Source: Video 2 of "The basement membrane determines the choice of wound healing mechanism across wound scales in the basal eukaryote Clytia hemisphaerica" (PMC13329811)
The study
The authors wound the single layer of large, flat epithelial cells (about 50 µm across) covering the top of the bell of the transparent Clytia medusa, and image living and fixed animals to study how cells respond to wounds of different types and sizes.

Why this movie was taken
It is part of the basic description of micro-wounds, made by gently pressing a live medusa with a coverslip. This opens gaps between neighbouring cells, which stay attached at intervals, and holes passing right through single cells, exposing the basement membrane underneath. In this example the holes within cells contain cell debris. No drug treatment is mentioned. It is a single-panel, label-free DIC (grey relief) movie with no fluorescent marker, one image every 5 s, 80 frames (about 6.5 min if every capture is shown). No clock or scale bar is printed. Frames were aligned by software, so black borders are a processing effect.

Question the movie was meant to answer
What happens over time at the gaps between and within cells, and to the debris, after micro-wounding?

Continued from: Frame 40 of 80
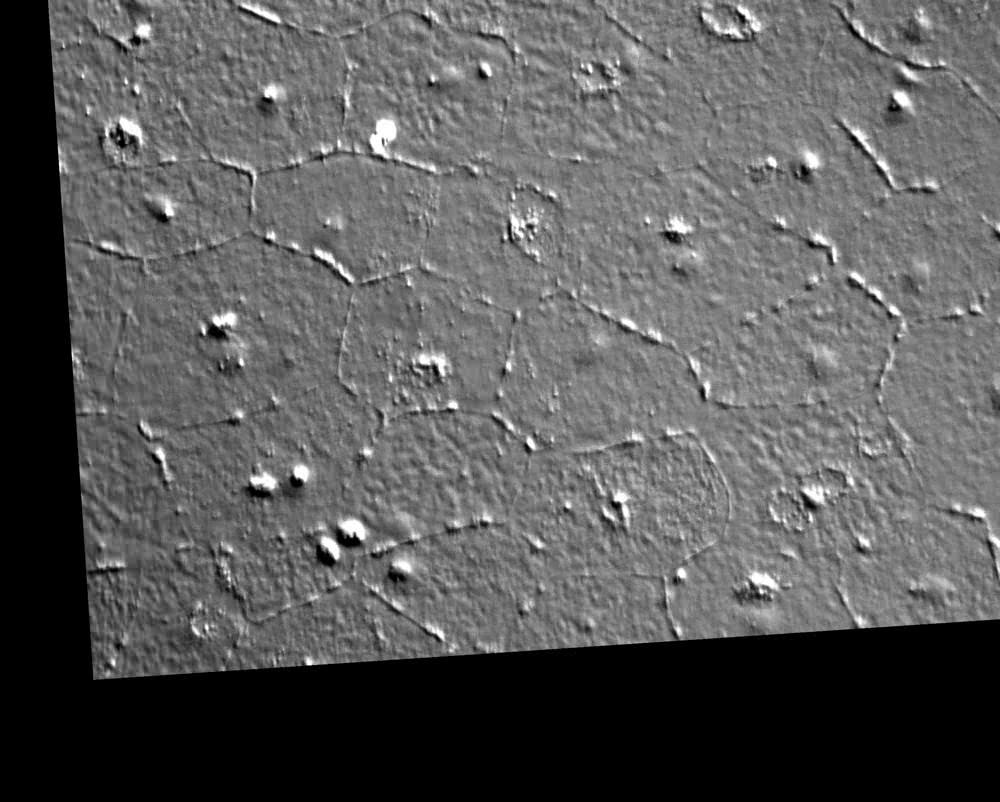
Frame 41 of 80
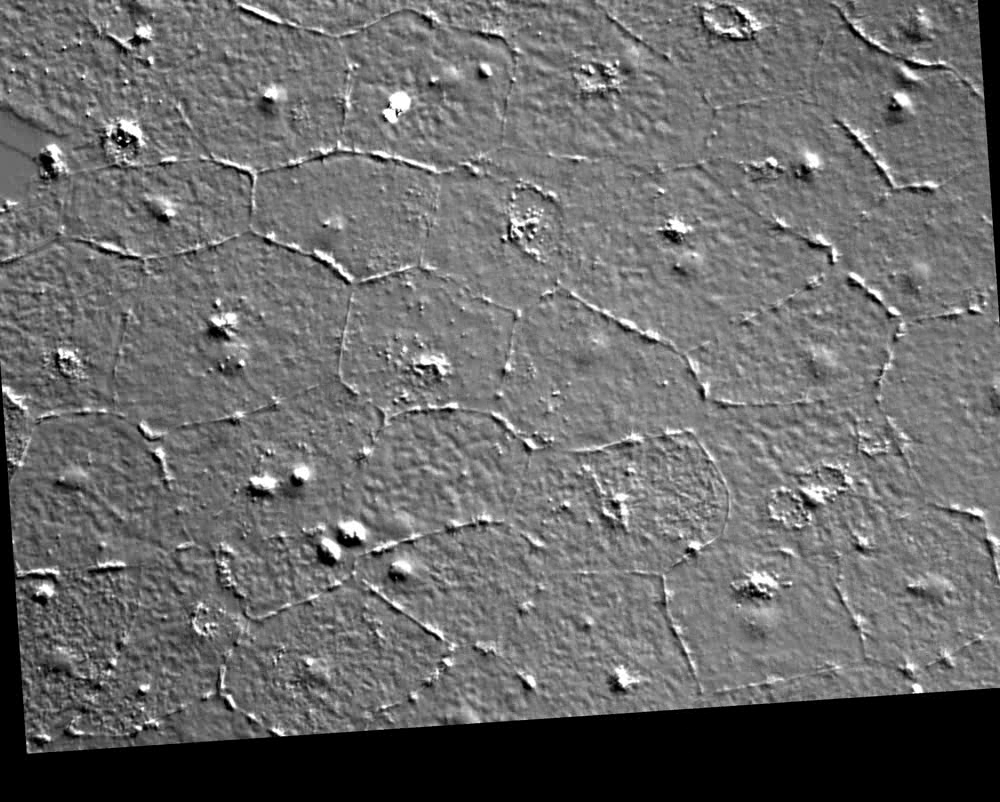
The pierced cells made no resolvable progress in closing their holes over these 5 s. Granules still ring both lobes beside the large particle, and the recently closed holes keep compact mounds of debris, with no sign of dispersal or uptake.

The cell contacts look crisp and beaded again with sharper focus, so the thinning I tentatively read as piled-up edges flattening was probably optical. Returning lower cells have mostly continuous borders, and one contains a tight granule clump, so another displacement has caused no obvious reopening there. At the far side, a smooth patch without the texture of cell surface, bounded by a distinct edge, may be basement membrane in a wider wound. It is cut by the image edge, so its closure cannot be judged.

The bright body and the small particle on a distant border again moved together across stationary cells, supporting attachment to the coverslip rather than debris expelled by the wounds.

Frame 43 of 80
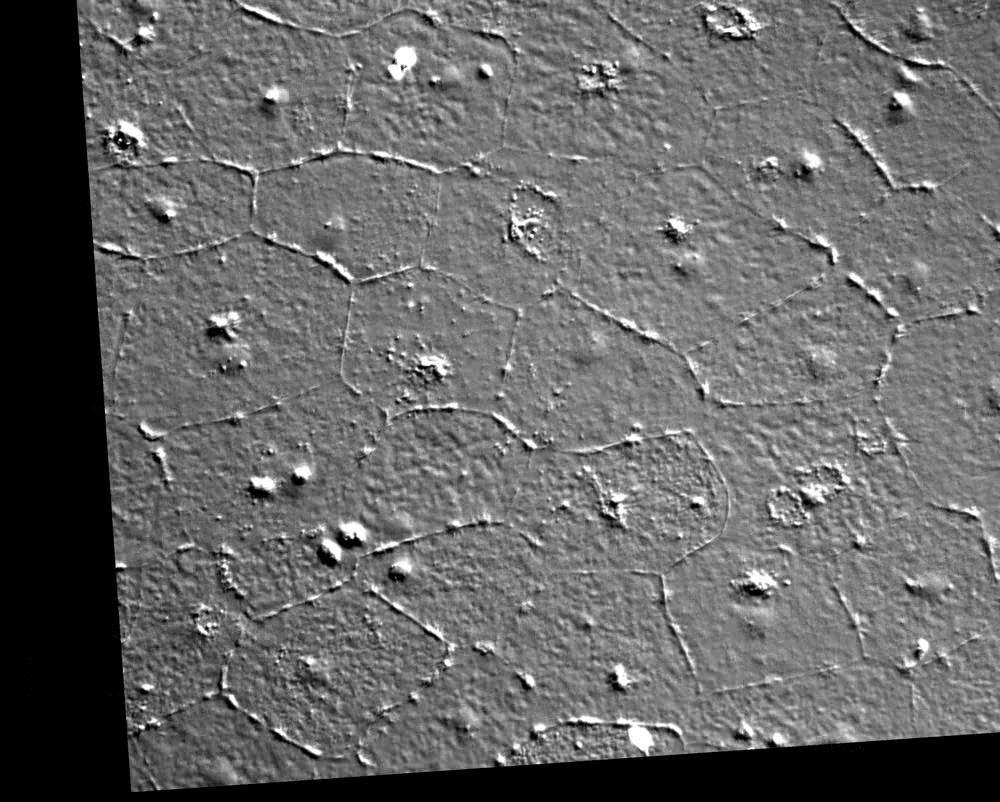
The pierced cells made no resolvable progress in closing their largest holes over these 10 s. Granules still outline both lobes beside the large particle and the broad wound in a cell nearer the middle of the sheet, as expected if these margins advance slowly. The compact mounds in closed holes persist, so heaped debris is neither dispersing nor visibly being taken up.

The sheet shifted again, and the borders visible throughout stayed continuous. A lower cell that came back into view has a beaded, joined upper border, so the repaired contacts tolerate this motion. The possible wider wound at the far side is now cropped out, so it remains untested.

One small granule beside a compact mound appeared to leave it, moving toward the nearest border. It moved in step with the bright body and the particle in the coarsely textured cell, so it is probably attached to the coverslip rather than debris expelled by the healing cell.

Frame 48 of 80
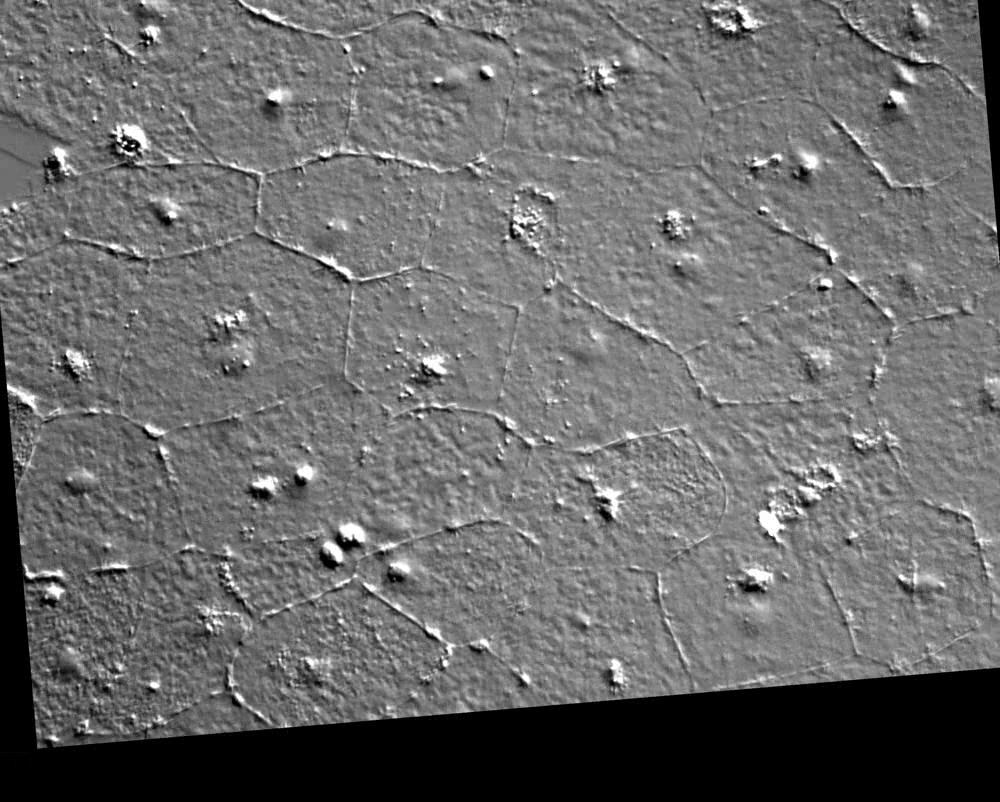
The pierced cells are bringing several medium-sized holes to apparent closure. Over 25 s, the granule ring in the cell near the upper edge lost most of its open centre and became a compact clump. Small rings in two cells on the far side of the sheet flattened into short ridges or narrow clusters, and one in a lower cell collapsed into an irregular heap. Debris thus still travels with the converging margins, as expected if lamellipodia sweep it inward.

The largest holes lag but are tightening. The broad central wound remains a ring, only slightly smaller. Beside the large particle, both lobes look more crowded, although a bright body now overlaps the lower one; having crossed several cells to get there, it is not swept debris.

Borders between cells remain continuous as the sheet shifts. The smooth, sharply edged patch is back in view, so a wider area of exposed matrix may persist, but cropping prevents judging its progress.

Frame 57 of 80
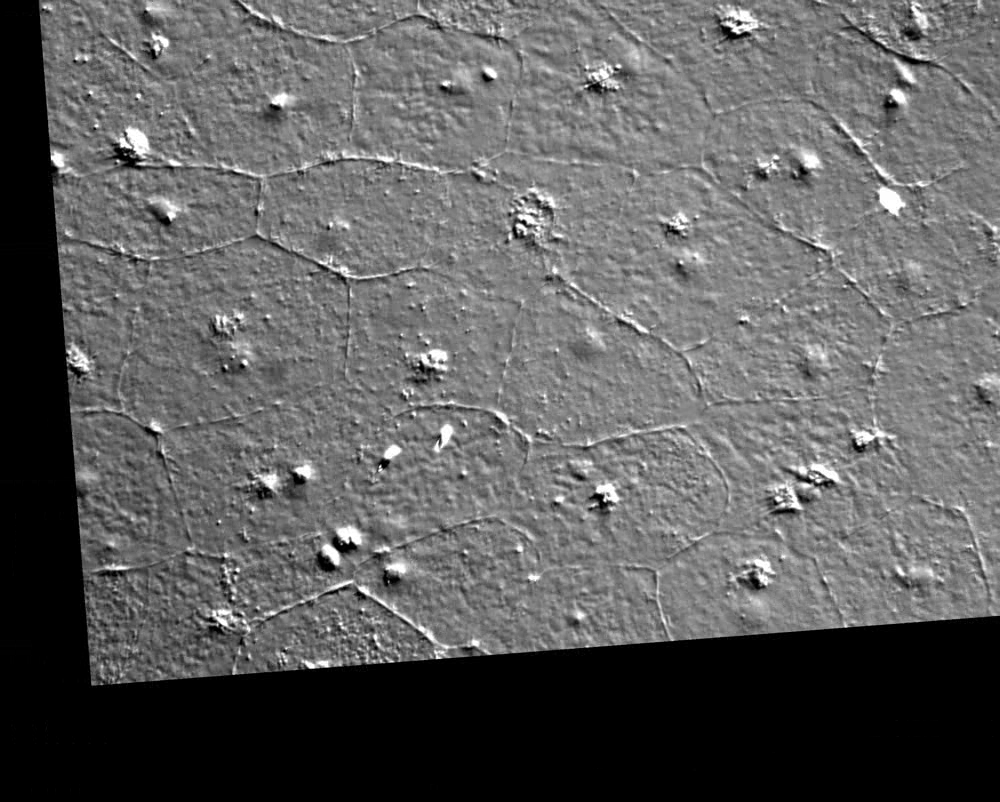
The pierced cells are now closing even their largest holes. Beside the large particle, the rings in both lobes kept tightening, then lost the last of their open centres about midway through this 45 s interval, over some 15–20 s, leaving two dense clumps that have stayed compact. This looks like the end of a gradual closure rather than a sudden start, and a brief loss of focus just before it may exaggerate the final step. A loose ring at a nearby border tightened at about the same time, and the ring next to the possible wider wound filled into a mound. The broad central wound lags, shrinking to a crowded rosette.

Fine streaks now radiate from several clumps, notably the lower lobe. They were absent there at the start of the interval in a comparably sharp image, so focus alone is unlikely to produce them. They may be wrinkles where the cell surface is pulled inward. In larger Clytia wounds, lamellipodia meet first and a myosin II-dependent contraction follows [PMC5735930], so a similar step may join the spreading here. Filopodia or fibres left between converging edges could look similar.

The debris remains heaped, without visible clearance, and borders show no reopening.

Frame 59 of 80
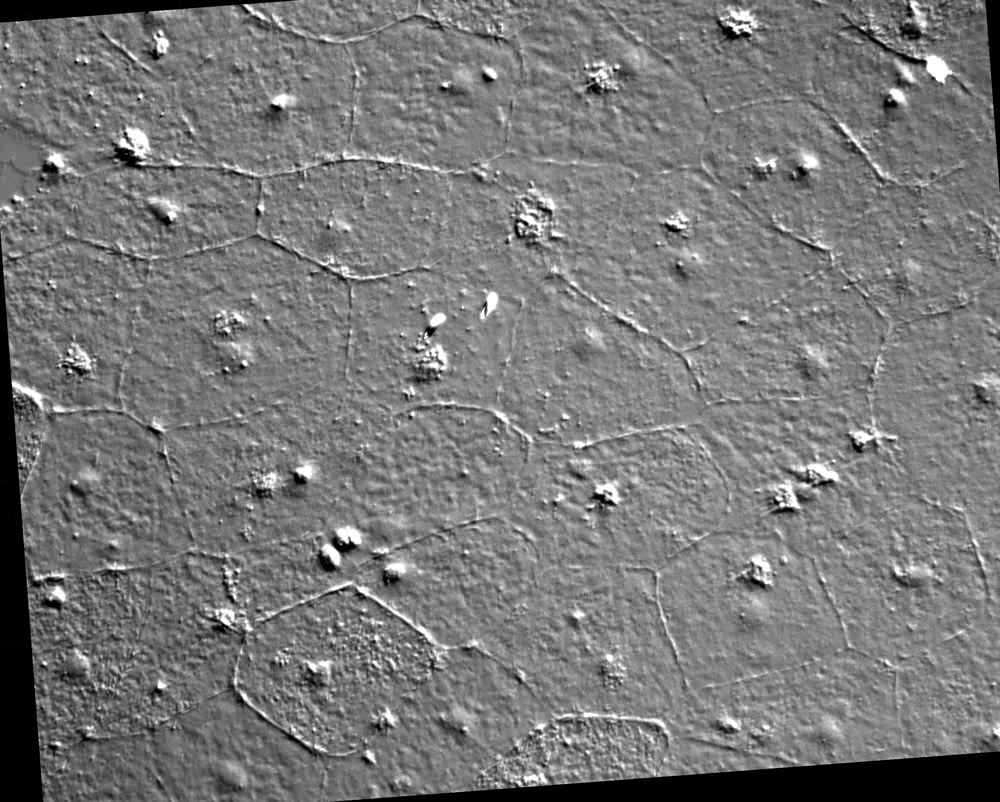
The pierced cells made little further progress over these 10 s, so the largest holes have settled into a stable, apparently closed state once their open centres filled. Both lobes beside the large particle keep their dense debris clumps, with no spreading, reopening or visible clearance. The broad central wound is still the laggard: its granules look slightly more crowded, but the change is barely beyond frame-to-frame variation.

The fine streaks look shorter around the clump in the cell below those lobes, while some persist at the lower lobe. Wrinkles relaxing or thin processes retracting could explain this, but focus could too.

The returned lower cells, including the coarsely textured one, have largely continuous borders and compact clumps in their former holes, so the repairs withstand another shift. The smooth, sharply edged patch is also back, cut by the image edge, and a wider area of matrix may remain exposed there. The bright bodies again crossed stationary cells in step, independently of the debris.

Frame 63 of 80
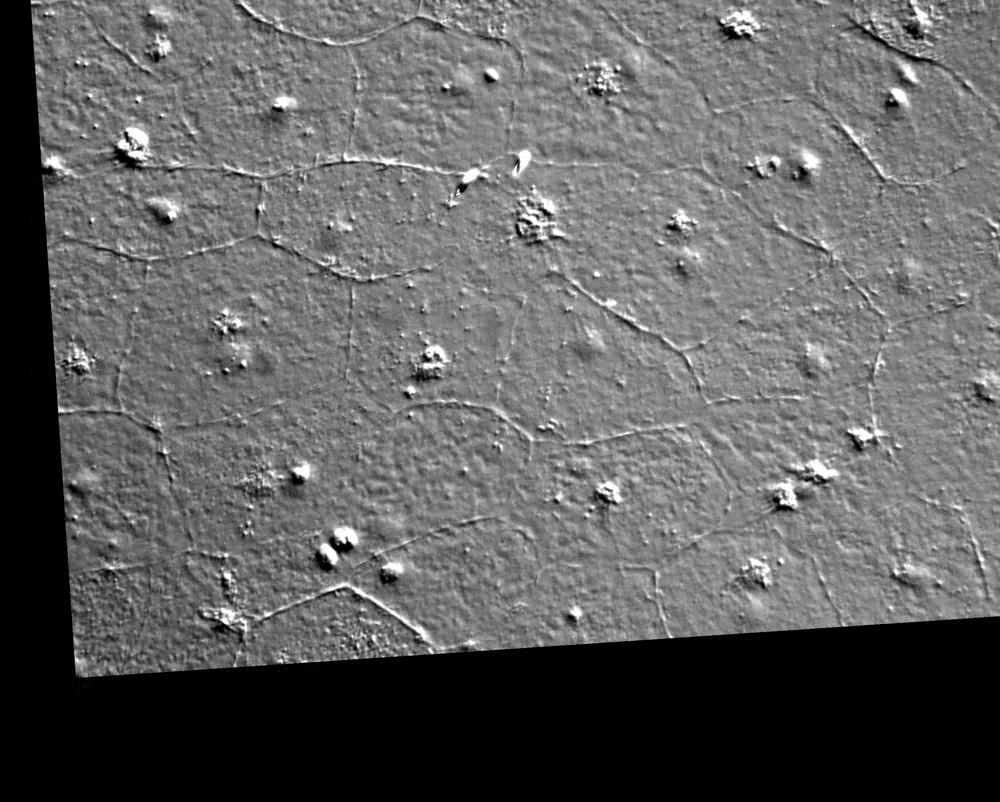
The pierced cells have largely settled after closing their holes, and the region around some closure points is smoothing out. Beside the border near the large particle's former wound, prongs radiating from one clump shortened progressively over these 20 s until little remained, while the adjoining border stayed well defined. Their stepwise loss makes a pure focus effect less likely than I suggested. Wrinkles relaxing as tension falls would fit, as would thin processes retracting. Fine streaks persist at the lower lobe and several other clumps, so this is not synchronous.

The broad central wound remains a crowded rosette with no clear advance. Most debris stays heaped; two clumps look slightly looser, but softer detail prevents calling this dispersal or uptake. With the bright bodies moved away, the mound they had partly overlapped is seen to be compact and stationary.

Visible borders remain continuous as the sheet shifts again. The possible wider wound and the lowest cells are cropped out, so their repair cannot be judged.

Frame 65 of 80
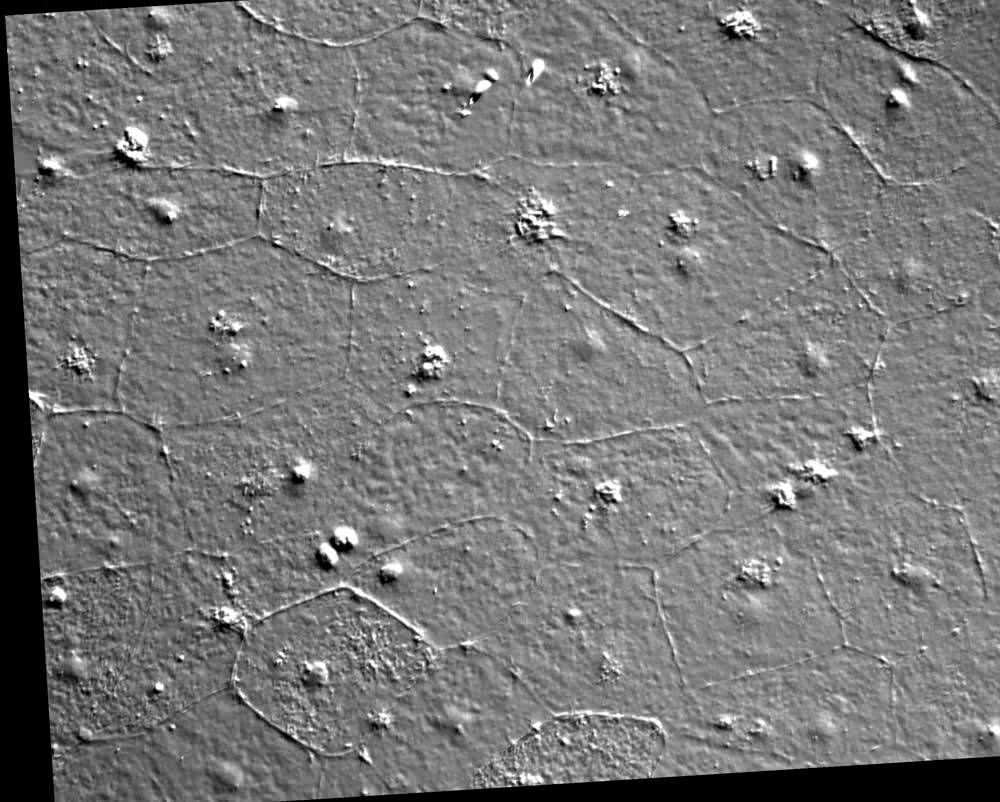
The pierced cells show no resolvable advance over these 10 s, so most repairs have reached a plateau. The broad central wound is still a crowded rosette, and the dense clumps from the two former lobes keep their shape, with fine streaks still at the lower one. Swept debris has not been visibly cleared. The new specks near one compact clump are not convincing dispersal, because small particles elsewhere moved in step with the bright bodies, as expected of objects on the coverslip.

The lower cells return with continuous, thin, beaded contacts that meet at intact junctions, so these repairs also withstood the latest shift. Their former holes hold compact clumps, one with short radiating prongs, while a few remain looser clusters whose closure is uncertain. The coarse texture of some cells stops at their sealed borders, so it is a property of individual cells, possibly reflecting injury. The possible wider wound remains too cropped to judge.

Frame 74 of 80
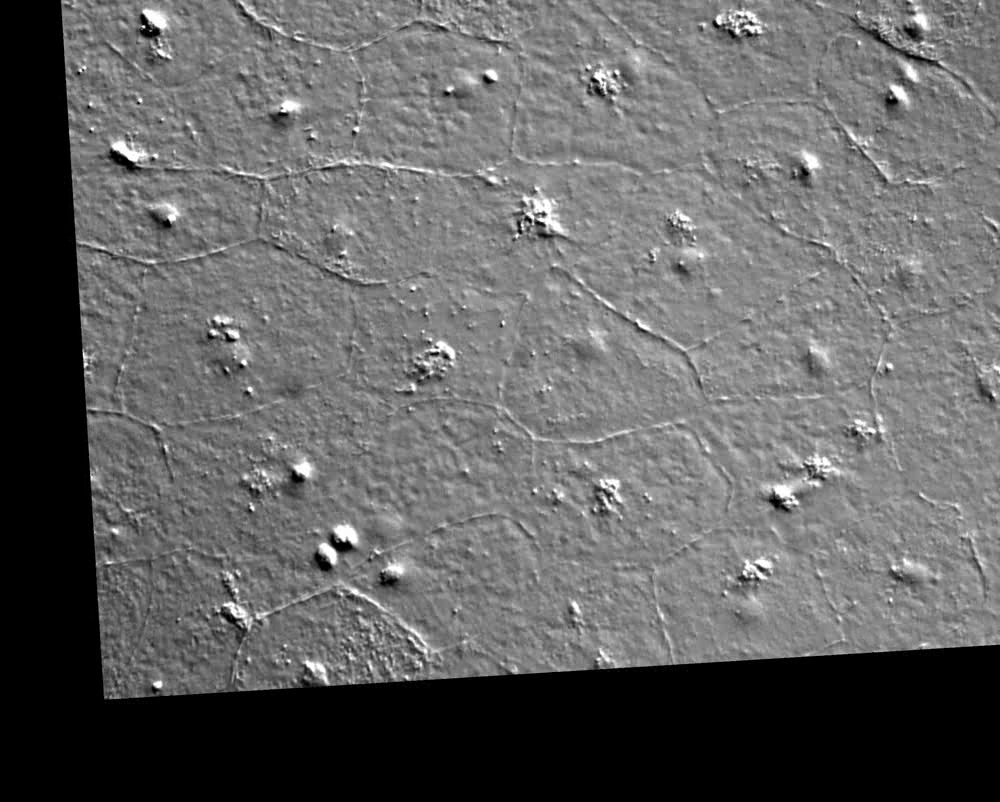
One pierced cell has now visibly shed debris. At the mound next to the possible wider wound, a bright body lodged in that wound since the first frame drew apart from the rest of the heap, separated late in this interval and moved away within about 15 s, leaving a flatter mound against an intact border. Debris that can be carried off this way must lie on the outer face of the epithelium, so this heap was pushed outward rather than taken up. Once free, the body kept pace with the camera while the cells slid past, so it probably stuck to the coverslip, and the cell may not have ejected it unaided.

Other closure sites are still being remodelled. In the cell below the two former lobes, the loose granule cluster first spread into a short ridge, then gathered into a narrower clump over these 45 s, so convergence probably continues there. The fine streaks around the lower lobe shortened late in the interval, as already happened at its neighbour by the border, which fits wrinkles relaxing or thin processes retracting as tension falls, though detail softened. Several mounds look looser and more granular, but most debris stays over the closure sites.

Visible borders remain continuous. Some look thinner, but focus may explain that. The lowest wounds are cropped out.

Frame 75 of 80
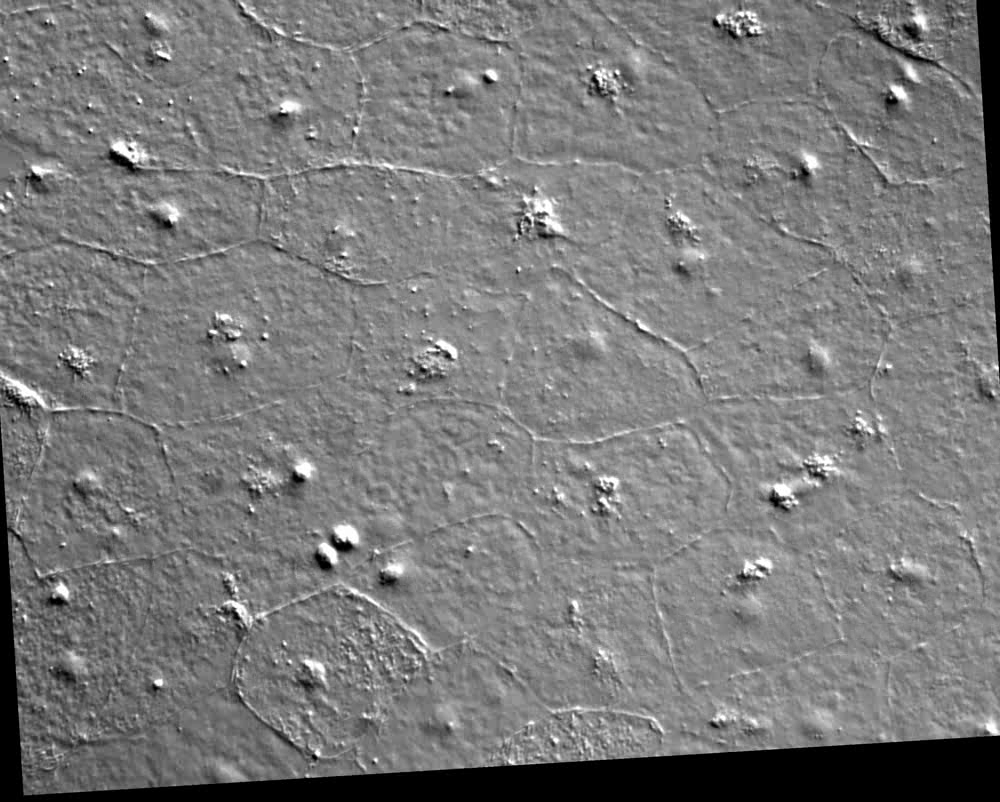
The pierced cells made no resolvable progress over these 5 s, so most closure sites remain on the plateau. The paired clumps left by the two former lobes stay dense and in place, and the fine streaks around the lower one have not returned, though detail is comparable to the previous frame. That supports a real loss, by relaxing wrinkles or retracting processes, only weakly over so short a time. Debris beside the adjoining border, and in the cell below the broad central wound, looks slightly looser or divided, but this is too small to call dispersal.

Another shift brought the lower and outer cells back. The coarsely textured cell has a nearly continuous outline around its compact clump, and its neighbours' borders, though faint in places, show no obvious reopening. The repaired sheet therefore still moves as one piece. Two loose clusters in a lower cell persist, so closure there is uncertain, and the smooth patch at the far side remains too cropped to judge.

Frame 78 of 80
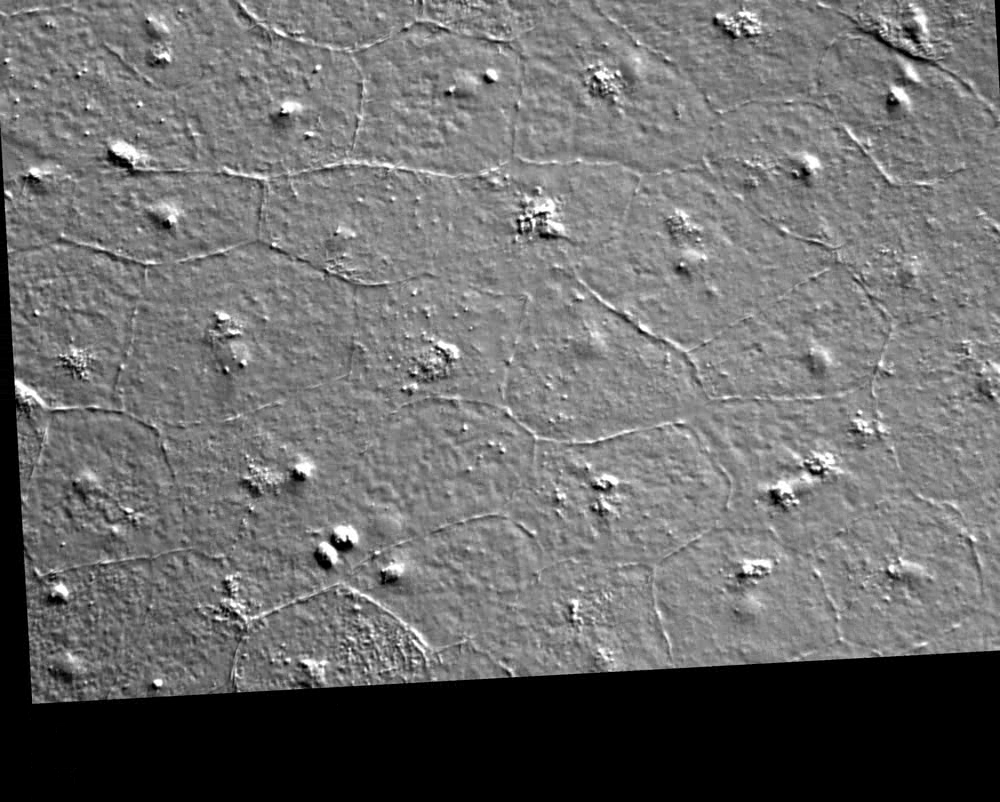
The pierced cells keep their holes apparently closed, while the debris over several former holes loosens slightly. Over these 15 s the clump by the upper corner of the coarsely textured cell went from compact to ragged, with short granular prongs, and fine granules became visible beside a mound in a cell near the far edge. Granules may be separating once the margins no longer press them together, but sharper focus at the cell surface could expose granules already there. The paired clumps of the former lobes stay dense, and no further debris is seen leaving a wound.

The epithelium looks more completely sealed than before: stretches of border that were faint now appear as thin, joined contacts around the lower cells. Focus, rather than new junctions, probably explains this.

The field shifted again and cropped the lowest wounds. The large drifting bodies are no longer in view; the bright bodies that remain have kept their places on the cells since the first frame, so they belong to the tissue or are firmly attached to it.

